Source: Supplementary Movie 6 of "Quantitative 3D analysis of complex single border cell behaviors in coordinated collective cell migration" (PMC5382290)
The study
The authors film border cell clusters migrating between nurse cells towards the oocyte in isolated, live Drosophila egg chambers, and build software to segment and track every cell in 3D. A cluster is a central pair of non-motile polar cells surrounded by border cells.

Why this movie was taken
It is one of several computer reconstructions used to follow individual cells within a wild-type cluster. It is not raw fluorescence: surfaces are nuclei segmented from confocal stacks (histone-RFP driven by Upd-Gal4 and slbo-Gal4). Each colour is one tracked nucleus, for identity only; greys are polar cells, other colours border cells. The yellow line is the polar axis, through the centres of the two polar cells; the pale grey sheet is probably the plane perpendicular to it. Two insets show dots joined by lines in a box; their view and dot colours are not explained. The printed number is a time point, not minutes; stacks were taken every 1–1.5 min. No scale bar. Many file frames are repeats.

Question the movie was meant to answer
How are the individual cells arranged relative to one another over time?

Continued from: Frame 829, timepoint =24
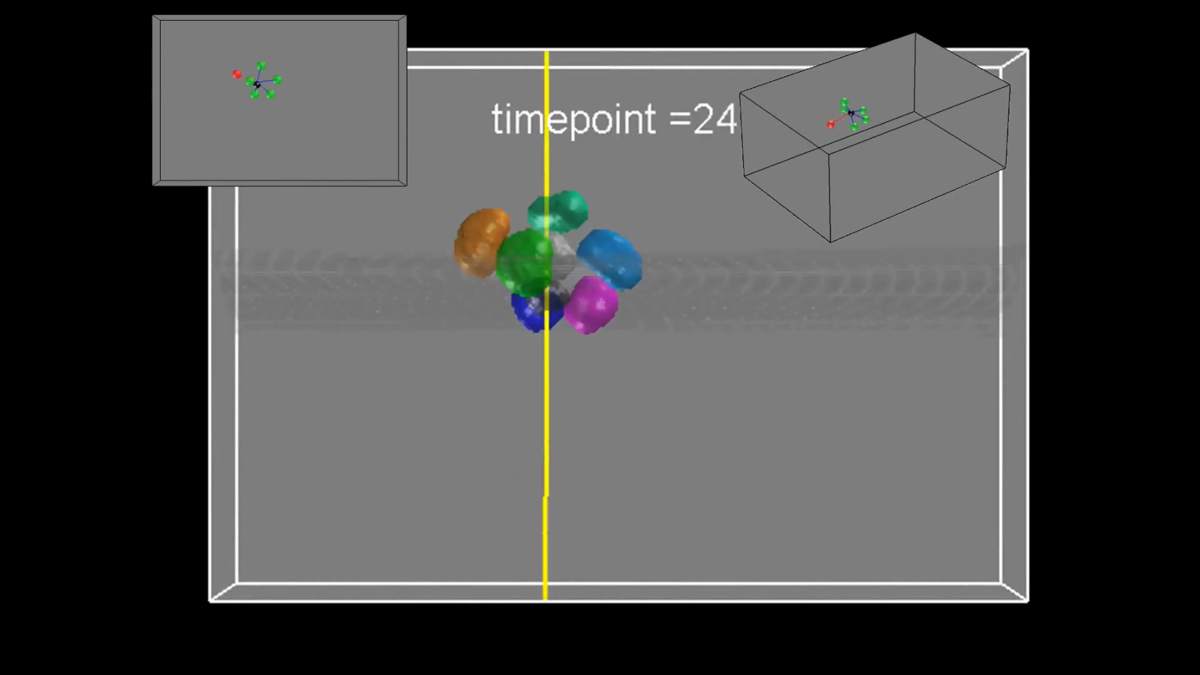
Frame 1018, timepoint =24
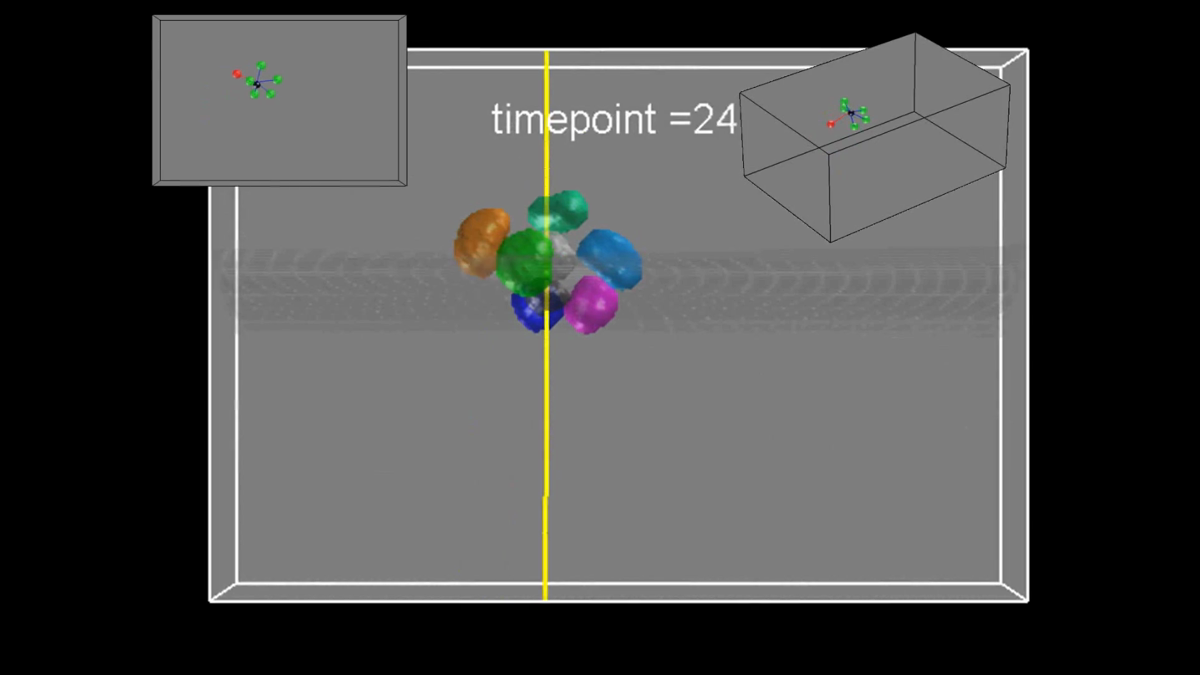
The cluster has not moved: the time point is still 24 and every nucleus holds its place, so this pause does not test whether the new arrangement lasts. The authors' arrows briefly pick out the mover, the neighbour that now sits on the polar axis, and the far-flank cell. These are the three cells in the predicted insertion, which supports my reading of who exchanged places.

The insertion is looser than my last note implied. The mover's nucleus abuts the far-flank cell's in this view but is still separated from the axis-end neighbour's, and its inset dot is the farthest from the centre. This cell has therefore left the axis end for the side of the cluster without settling close to the polar pair. Its body probably stays joined to the others through E-cadherin, with the nucleus held outward by crowding or by its own protrusive pull, but nuclei alone cannot show those contacts.

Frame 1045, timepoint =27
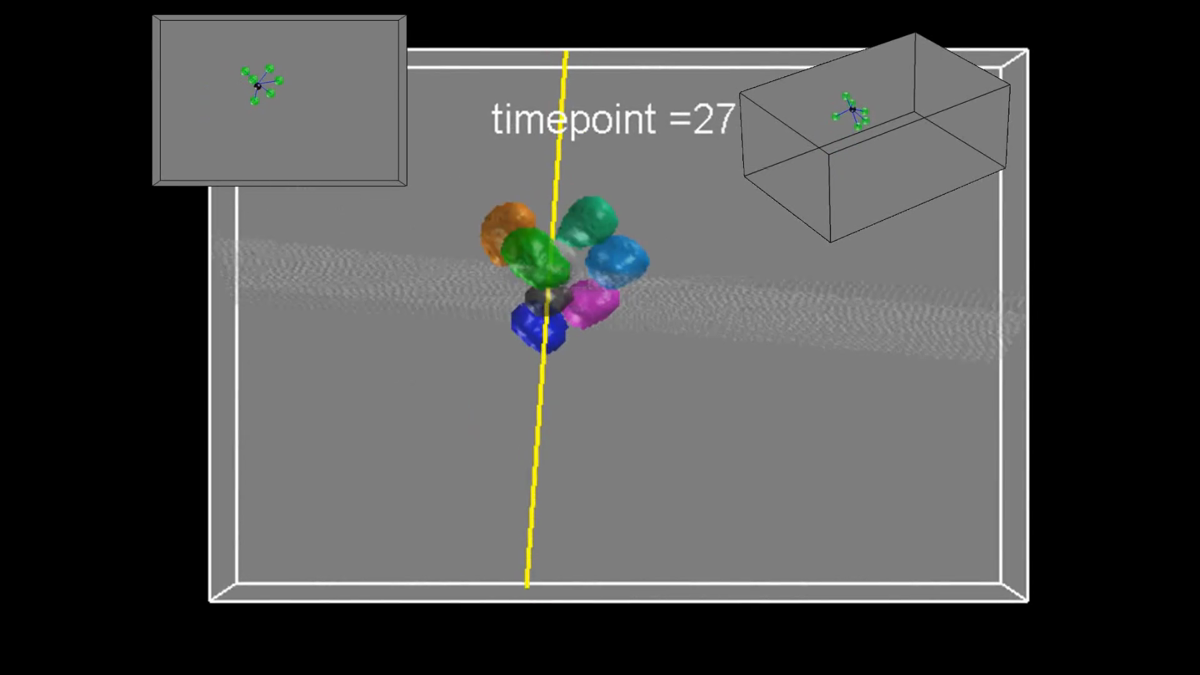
The cluster pulls its inserted border cell back toward the core. Over three time points (3-4.5 minutes) the mover's nucleus shifts inward, mostly after the first step, and becomes tucked partly behind the far-flank cell, while its inset dot moves nearer the centre. In the last step it also swings part of the way back toward the axis end it left. It still lies beside the axis, so the side position persists but is less clear-cut than before. The far-flank nucleus lengthens over the polar pair, perhaps from crowding, though viewing angle could contribute.

The axis-end neighbour slides off the axis to meet the former outlier's nucleus, so its sole hold on that end was brief and the two exchanging cells now flank it. At the opposite end, the other deep cell moves slightly outward, uncovering a polar nucleus. These small, unequal shifts suggest local remodelling of E-cadherin contacts more than a rigid roll, although their size is close to what the outlines can resolve.

The polar axis dips into depth at time point 25, then recovers, although the surrounding cells change little in that step; slight movement within the polar pair probably explains this.

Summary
A border cell cluster is a small adhesive tissue in which motile border cells carry two non-motile polar cells. In other work, PVR and EGFR raise Rac activity and a major protrusion forms in the lead cell, while E-cadherin gives grip and cohesion [PMC7200163].

Here six border cell nuclei stayed grouped around the polar pair for 27 time points (about 26–39 minutes) but kept trading places. The outlier drew in by 3, passed in depth between two marked neighbours by 7–8, and held the new order until 11. The exposed flank changed hands at 12, and by 13 the former outlier had returned to it and kept it. From 15 to 20 the cluster mainly rolled, by roughly 45°, which brought the polar axis from depth to across our view. Nuclei looked more spread out then, but their average distance from the core did not change. From 21 to 24 a second border cell left the polar axis end by crossing a neighbour in depth, then was drawn inward and partly back by 27.

Each step brought little advance, but the core ended about two nuclear widths toward the outlier's original side, where the companion surface reconstruction of this cluster (Supplementary Movie 10) shows most of its long extensions. That fits migration, although egg-chamber drift is not excluded.

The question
The movie largely answers it for this cluster. Border cells stay around a central polar pair, but their order is not fixed. Two exchanges are clearest: the outlier's insertion between two neighbours (1–8), undone at 12–15, and the axis-end cell's move to the side (21–24, partly kept at 27). Places last from one time point to more than ten. Taking depth from the two insets, no single rotation explains more than about a tenth of the movement in either exchange, whereas one rotation explains roughly two-thirds of it from 15 to 20. Rolling and neighbour exchange therefore both occur, at different times. Projected order alone can mislead: in Supplementary Movie 7, which the authors class as without exchange, the four border cells turned through most of a circle and two nuclei briefly crossed in view, yet the cyclic order returned. Inset depths are coarse, nuclei alone cannot show contacts, and one cluster cannot say how often exchange occurs.

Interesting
1. The lead may have been handed over and taken back. In the companion reconstruction the outlier's forward extension shortens from 2 to 3; another grows on the flank its neighbour holds (6–11) and shrinks at 12–13; then the former outlier returns there and extends a long one (16–26). Moderate confidence: the timing matches, but the middle extension is not assigned to a cell and oocyte position is not shown. Test by tracking many clusters with a Rac sensor, then photoactivating Rac in a displaced cell to see whether it regains the front.

2. The polar axis sometimes swung while surrounding nuclei barely changed (9, 25), yet from 15 to 20 it turned with the whole cluster. The polar pair may rotate semi-independently at times, or small centre errors may swing the line. The swings are visible, but their cause is uncertain. Test with repeat segmentation, polar cell membrane labels, and E-cadherin knockdown in polar cells.

3. The movers' nuclei looked elongated near crossings (9, 22–23). Squeezing between adherent neighbours could do this, making nuclear stiffness a limit on exchange. However, the former outlier's nucleus was also elongated at 19–21, away from any crossing but while its long extension was out, so protrusive pull may stretch nuclei too. Low confidence, because viewing angle and segmentation matter. Test by measuring 3D nuclear shape with membrane markers, and by altering lamin levels or myosin activity.

